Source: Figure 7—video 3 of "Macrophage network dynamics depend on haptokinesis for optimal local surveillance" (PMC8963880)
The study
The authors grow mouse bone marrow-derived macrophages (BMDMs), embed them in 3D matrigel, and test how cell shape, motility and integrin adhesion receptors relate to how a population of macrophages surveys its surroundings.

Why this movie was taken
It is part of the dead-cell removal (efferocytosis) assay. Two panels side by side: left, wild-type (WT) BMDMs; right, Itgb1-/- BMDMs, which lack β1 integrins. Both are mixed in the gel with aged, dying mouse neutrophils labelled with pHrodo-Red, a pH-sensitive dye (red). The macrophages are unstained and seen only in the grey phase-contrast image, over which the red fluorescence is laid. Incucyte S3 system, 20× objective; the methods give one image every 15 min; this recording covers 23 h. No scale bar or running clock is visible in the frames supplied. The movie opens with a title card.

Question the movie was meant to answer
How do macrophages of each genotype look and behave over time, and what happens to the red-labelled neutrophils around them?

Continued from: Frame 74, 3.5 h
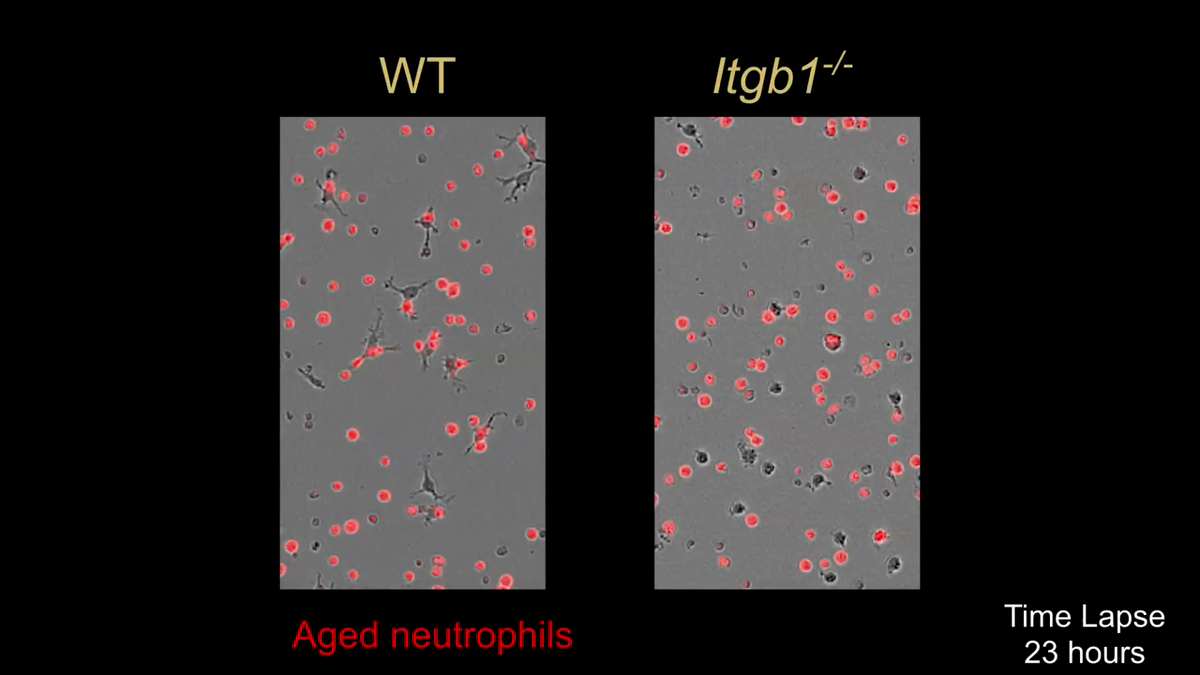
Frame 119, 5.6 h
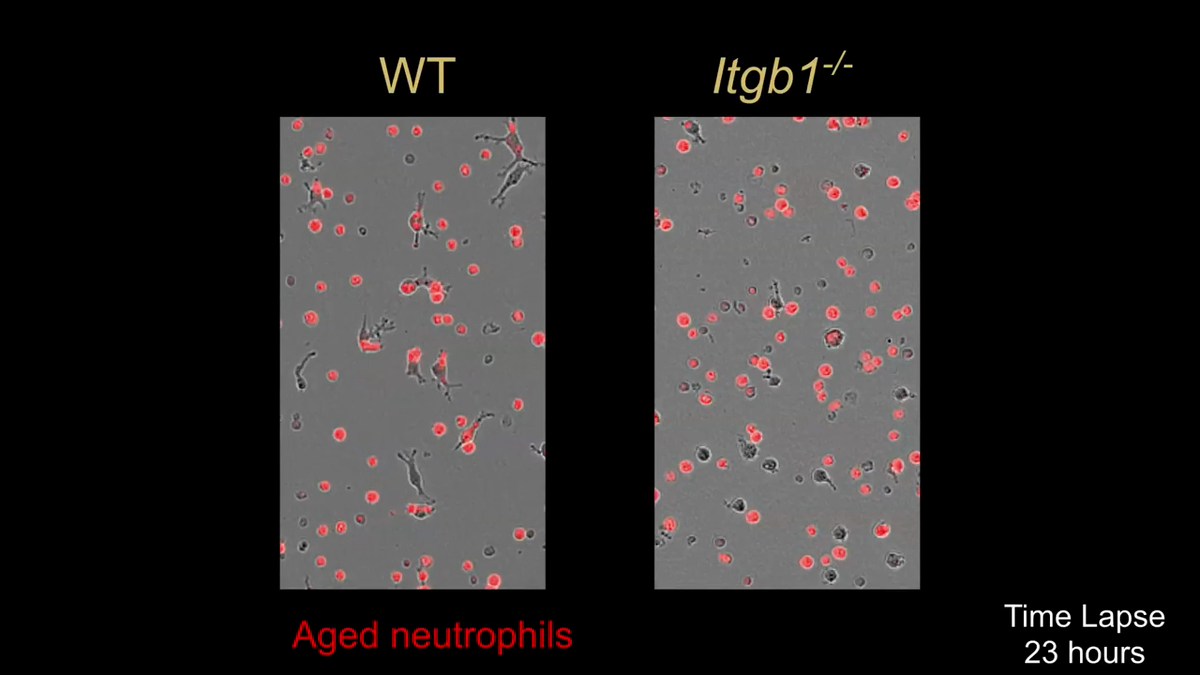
The wild-type macrophages are now remodelling and handling prey. The whole wild-type field drifts together, so only movement relative to free neutrophils counts. By that measure, one branched cell has shifted toward a nearby neutrophil pair and now arches between it and another corpse, apparently the one it carried before. A neighbour has pulled in a prey-bearing process, gathering its pHrodo into a band at one end, while the free neutrophil just beyond stays put. In other cells, separate discs have become streaks along the body. Together these suggest corpses being drawn in and deformed, probably by actomyosin pulling through matrix-anchored processes, although full engulfment is not resolved.

The *Itgb1*-/- macrophages mostly keep their places, but they are not inert. The one between two neutrophils has raised a blunt process away from both, which remain separate, and another has grown a short tail. Protrusion thus persists without visible capture. Isolated neutrophils remain abundant in both gels.

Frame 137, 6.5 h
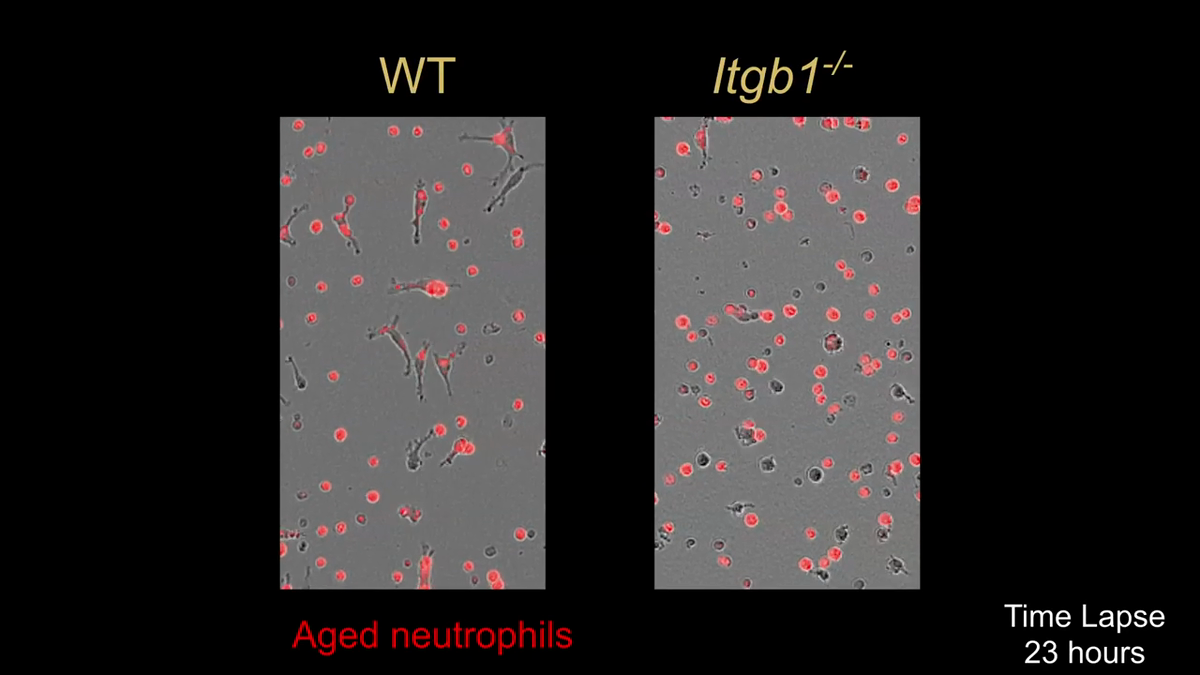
The wild-type macrophages are now actively hunting, and whole corpses are disappearing into them. The arching cell contracted around its prey, then reached the free neutrophil pair beside it; that pair is gone and the cell carries one large pHrodo mass between two new processes. A branched cell took a nearby neutrophil, and its body signal rose. Another reached a dark, weakly labelled round body, which appeared to brighten at the process tip before vanishing, as phagosome acidification would predict. The repeated reach, pull and re-extension probably uses β1 grip as a winch and moves the cell to new prey. A cell that had gathered its pHrodo into a band carried it along as it crawled, strong evidence of internal cargo.

Most *Itgb1*-/- macrophages stay compact, and one tail retracted. However, the cell between two neutrophils turned sideways over two weakly labelled bodies, no longer separate, and now shows pHrodo inside its outline. A second knockout macrophage crept about one cell width until it overlapped a neutrophil pair, though both corpses are still visible. β1 loss thus probably limits reach more than engulfment itself.

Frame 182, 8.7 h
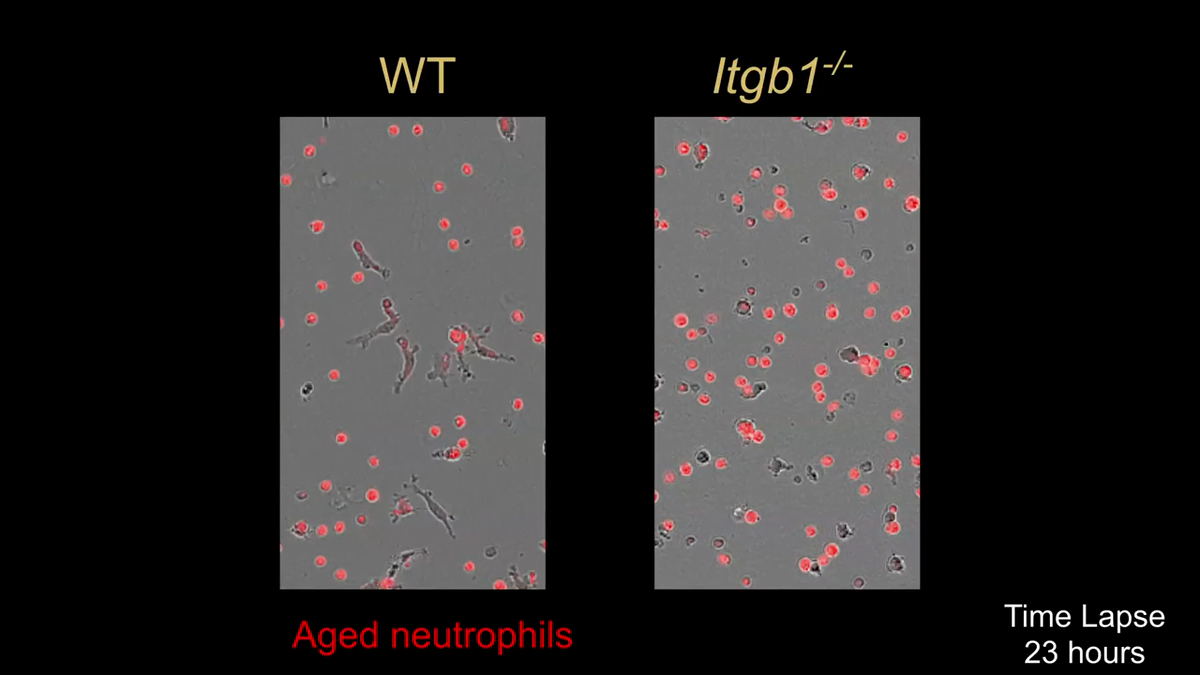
The wild-type macrophages keep foraging while carrying their meals. The most heavily loaded cell reached a lone neutrophil with one process, and that neutrophil disappeared. A second macrophage then met it, and they separated; whether cargo passed between them cannot be told. As the loaded cell moved on, two weakly labelled bodies vanished beside its advancing end, suggesting more uptake. Several other prey-bearing cells now show fainter, more diffuse pHrodo, perhaps from digestion and dispersal, though focus could contribute. Success is not automatic: one unlabelled macrophage left a nearby neutrophil uneaten, and another wild-type cell shrank to a small dark body, retracting or perhaps dying.

*Itgb1*-/- macrophages also capture prey, but over short distances. The cell earlier between two neutrophils has rounded around a pHrodo core, and the one overlapping a neutrophil pair took one of the two. A third crept about a cell width to a weakly labelled body, which vanished as a bright pHrodo mass appeared in the cell within about 15 min, as phagosome acidification would predict. Two more reached out with processes about a cell width long or less: one drew itself against a neutrophil, and the large cell with patchy signal since the start moved toward a neutrophil cluster and hooked onto it. Such reaches may use weak grip through other integrins or amoeboid pushing. Most knockout-gel neutrophils remain in place, consistent with limited reach.

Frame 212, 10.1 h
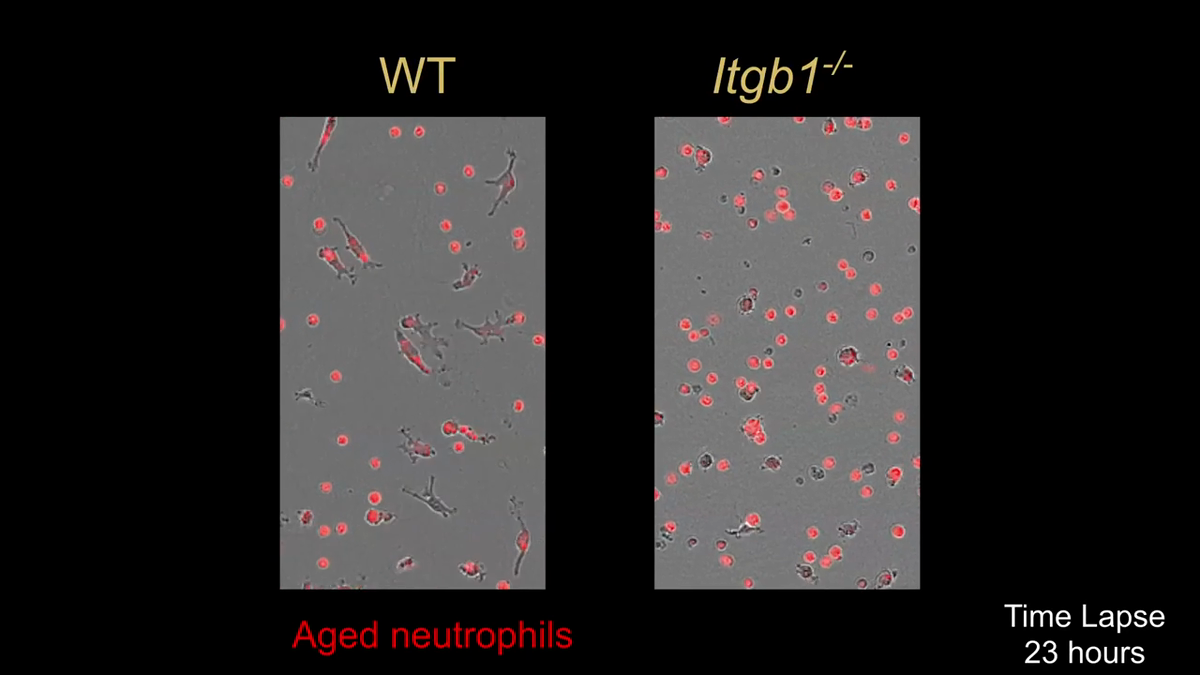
The wild-type macrophages are now eating serially: they arrive, swallow and carry on with several corpses aboard. One crawled to a neutrophil trio, took two in succession and now holds them as a bead-like pHrodo chain. The third was repeatedly touched by neighbouring macrophages yet remains, so contact alone does not ensure uptake, perhaps because its "eat-me" display or the grip on it is weak. Near the opposite side, two macrophages each gained strong signal as an adjacent lone neutrophil disappeared. Unlike rising signal alone, losing the corpse where a macrophage gains cargo points to phagocytosis. The shrunken dark wild-type cell has re-extended spiky processes, so it had retracted and was not dying.

The large *Itgb1*-/- macrophage hooked onto the neutrophil cluster reeled it in: over about two hours its body barely moved while most of the cluster slid into it, and it has contracted into a round cell with internal pHrodo. It already carried patchy signal at the start, so the vanished cluster is the evidence of uptake. Pulling on prey evidently does not need β1 integrins; other corpse receptors probably give the hold. In contrast, another knockout cell stayed pressed against two neutrophils throughout without taking either. Other knockout cells changed shape but stayed local, and most scattered neutrophils remain, which fits limited search.

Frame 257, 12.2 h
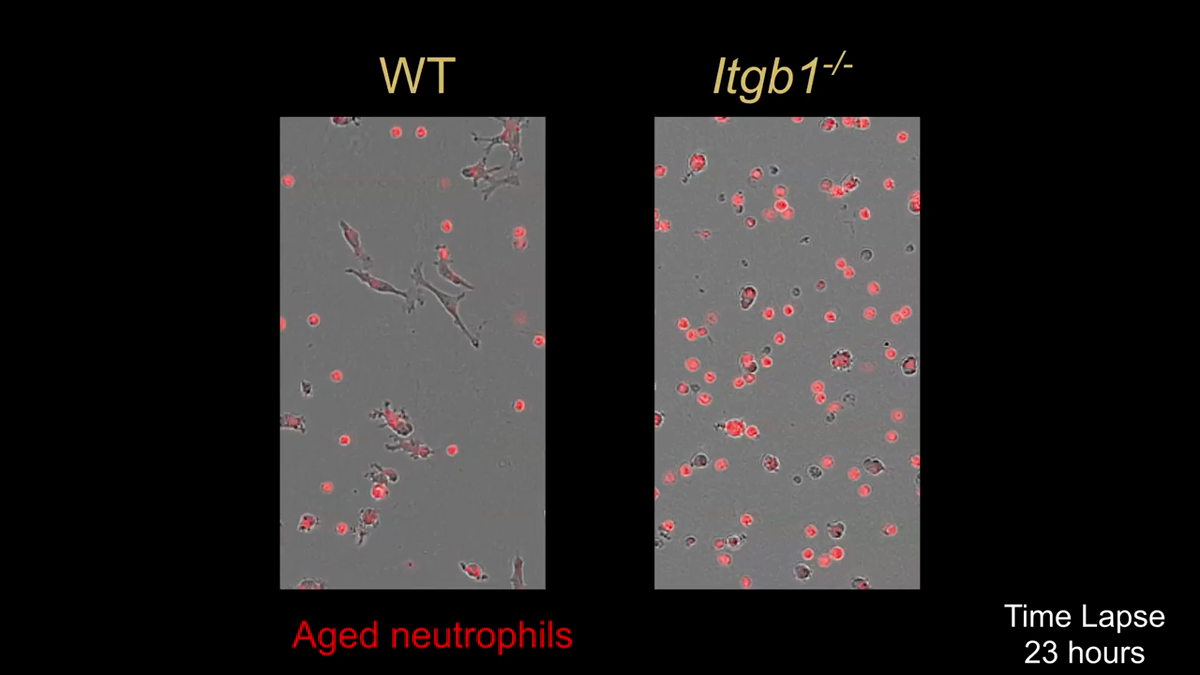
The wild-type macrophages keep thinning out the corpses as they cross the gel. One reached a lone neutrophil; within 15 to 30 min that neutrophil vanished and the macrophage carried a bright pHrodo mass at one end as it moved on. Another took one of a paired set beside it, sparing its partner. Other prey-bearing macrophages are now long and only faintly pHrodo-positive, which may reflect corpse breakdown or thinner spreading of cargo. They branch, contract and elongate repeatedly, so engulfed cargo does not appear to stop the grip-and-pull cycle. The last neutrophil of the earlier trio was approached closely again and still remains, which supports uneven palatability or brief, failed contact.

Another *Itgb1*-/- macrophage has probably fed: its adjoining neutrophil is gone, pHrodo fills its body, and it trails a short tail. The large cell that reeled in the cluster made contact with a further neutrophil and absorbed it over about two hours. But the cell pressed against two neutrophils let go of both after about five hours and moved roughly a cell width to lie against another. For that cell, contact was not enough, so capture or uptake can fail too. Most distant knockout-gel neutrophils persist, so search still looks like the main limit.

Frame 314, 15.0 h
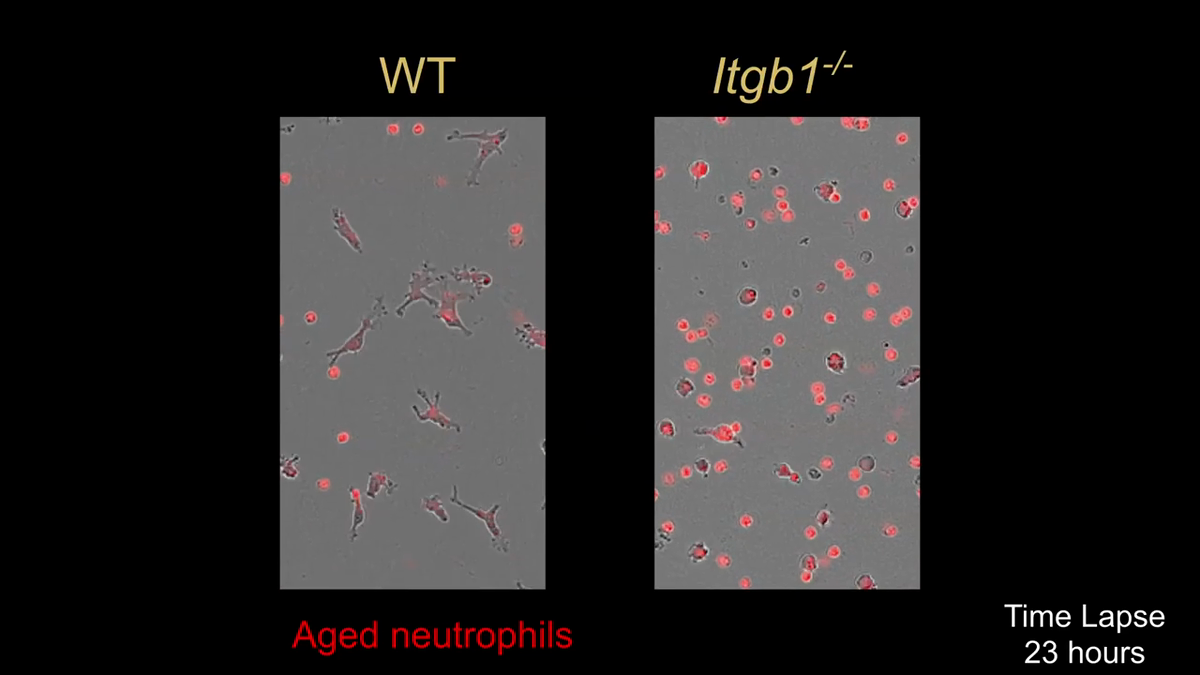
The wild-type macrophages continue to harvest the remaining isolated corpses. One caught a lone neutrophil beside a foraging pair, pulled it into a stretched pHrodo band within about half an hour, and moved on while the signal grew more diffuse. The last neutrophil of the earlier trio, left behind after many contacts, was finally swallowed within about half an hour when two macrophages converged on it, so refusal can be temporary. At least three more lone neutrophils disappeared as macrophages arrived and gained signal, and another newly arrived cell now covers a neutrophil at the field's edge. A long process has just reached a further corpse, still round outside the cell. Prey is becoming sparse, so these cells probably depend increasingly on travel and repeated re-extension.

*Itgb1*-/- macrophages are making short trips. One now lies, pHrodo-positive, where a small neutrophil group stood, and a prey-bearing cell has stretched into a tapered spindle. A slender one, which had earlier clung for hours to a large neutrophil and left it uneaten, took a smaller corpse and then a weakly labelled body beside it, a slow version of serial feeding. Residual grip through other integrins, or amoeboid pushing, could support this. Yet most scattered neutrophils remain in place, even though several knockout cells are loaded, which points to limited search, with patchy capture as a second possible limit.

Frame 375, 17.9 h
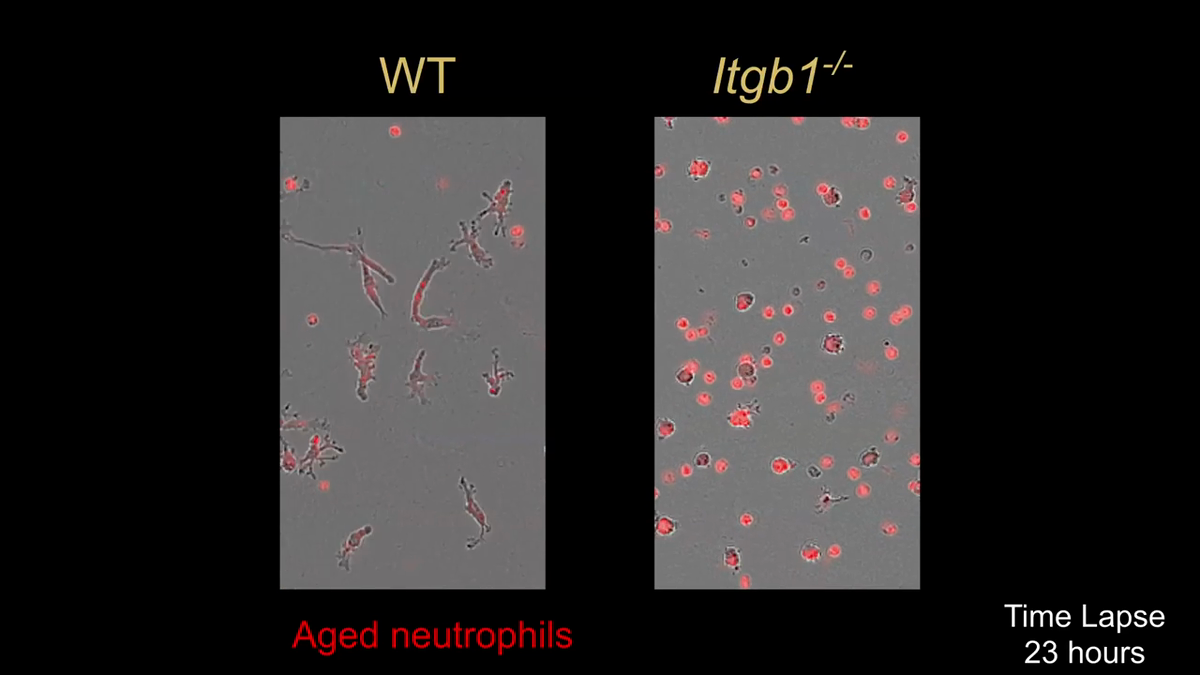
The wild-type macrophages have nearly exhausted the prey within view, and their late catches show that repeat visits matter. The process that had reached a lone neutrophil withdrew and left it. Nearly three hours later another macrophage covered it, and the corpse was replaced by bright internal pHrodo. Below it, a second neutrophil was met by several macrophages over about two hours, was gripped at the end of one, and then vanished as a neighbouring cell showed strong signal. Early refusals can thus be temporary, perhaps because tethering failed or "eat-me" display was still increasing. Cells still switch between long, curved and compact branched forms, so earlier meals have not stopped the motility cycle.

*Itgb1*-/- macrophages are feeding too, but locally. The spindle rounded up with strong pHrodo after its adjoining neutrophil disappeared. Another macrophage apparently moved between one and two cell widths onto a neutrophil and now carries signal there, and the slender serial feeder crept over one more corpse and took it. Many free neutrophils remain unmoved, again pointing to search as the main limit.

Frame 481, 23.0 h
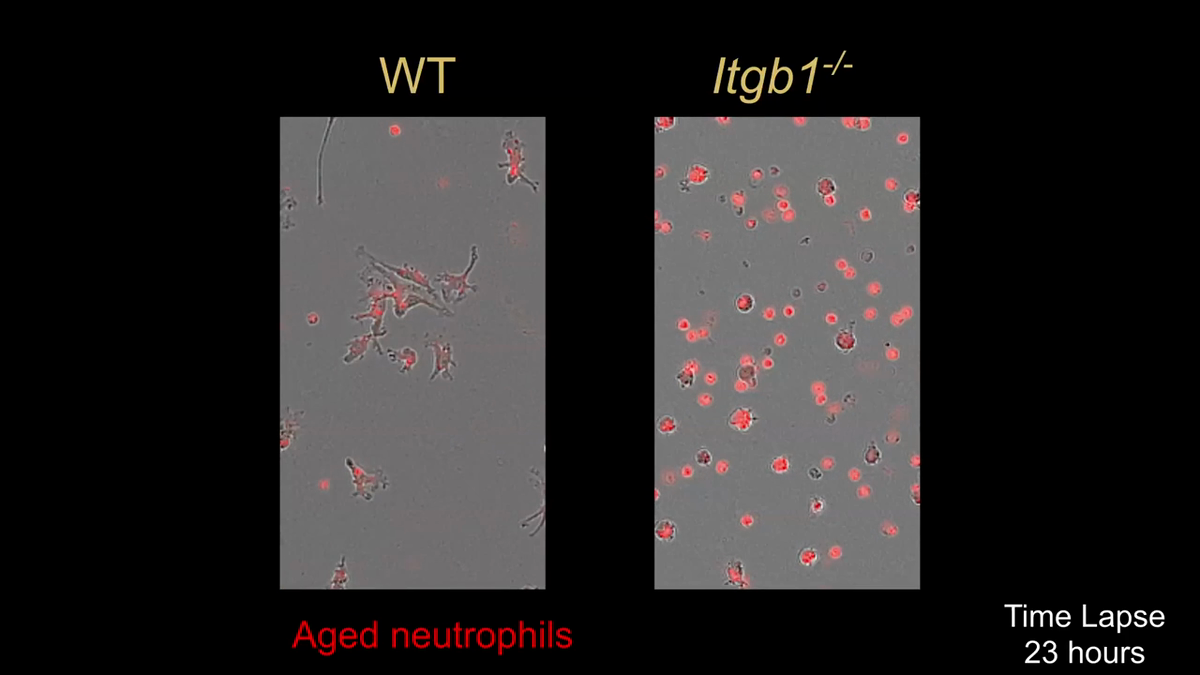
The wild-type macrophages have reached the end of their hunt with almost no free prey left. Before all motion stops, several loaded cells gather into a touching, branched group. Near the upper edge, one macrophage reached a neutrophil pair, covered the brighter one and moved off with a bright pHrodo mass about half an hour after first touching it; only a faint haze remains at the site, so this is almost certainly a late meal, though defocus may explain the haze. The group may be a chance meeting or mutual contact; no corpse lies at its centre to explain it. Only two or three lone neutrophils remain in view.

The *Itgb1*-/- macrophages mostly shuffle: the large cluster-eater shifts about one cell width, and a branched one retracts into a small pHrodo-positive body. But the slender serial feeder extended onto yet another neutrophil and began pulling it in. Dozens of scattered neutrophils still stay put beside loaded cells. Together this supports β1-dependent search as the main limit, with engulfment possible but perhaps less efficient.

The later stillness is a held last image: the cells stop changing well before this label, so it says nothing about late behaviour.

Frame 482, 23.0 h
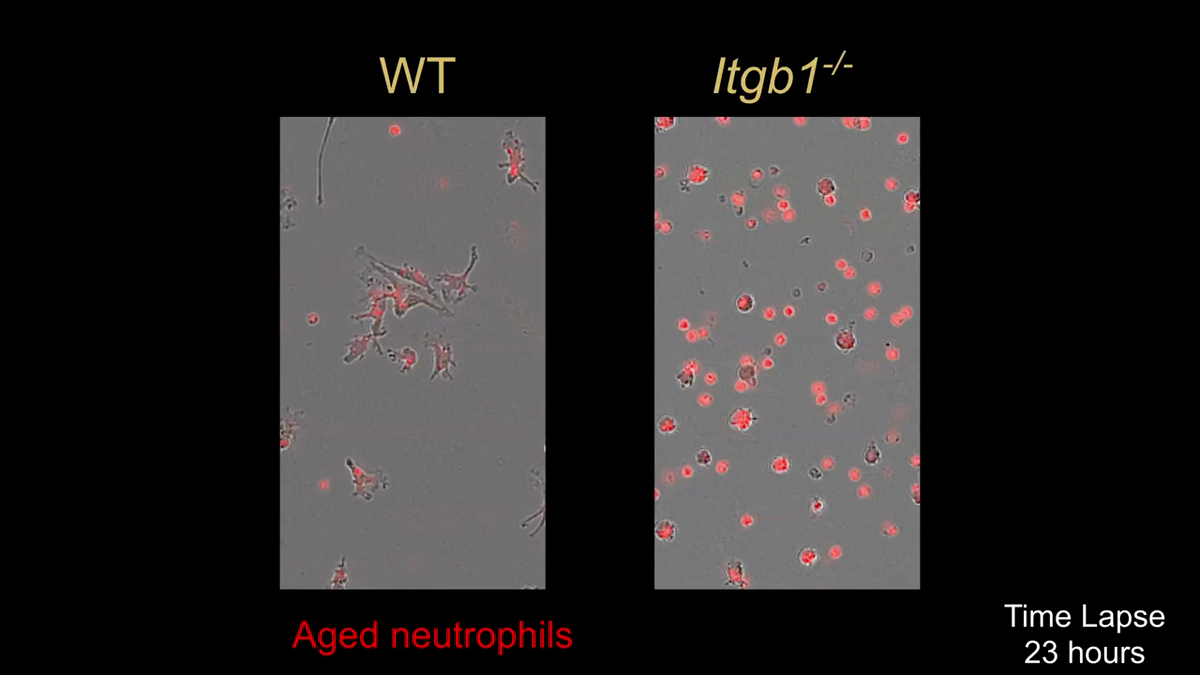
Neither macrophage population moved, fed or changed shape here. Every wild-type branch, knockout macrophage and free neutrophil is identical, so this is still the held last image, and the stillness says nothing about exhaustion or death.

The end state shows two different outcomes of losing β1 integrins. Several rounded *Itgb1*-/- macrophages are packed with lumpy pHrodo signal, as expected from multiple corpses in acid phagosomes, so uptake clearly does not require β1 integrins. Yet one large, weakly labelled macrophage still has separate, round neutrophils pressed against it, and this is the cell that had earlier let go of two others; it has been against one corpse or another for most of the recording. Another abuts a small cluster. Because the weakly labelled cell is not visibly full, satiety is a poor explanation for it; slow capture, poor health of the macrophage, or a depth gap between the cells are left. Limited search probably explains the many distant leftovers, with failed capture adding to them. Wild-type cells also refused some corpses at first, so contact without uptake is not special to the knockout.

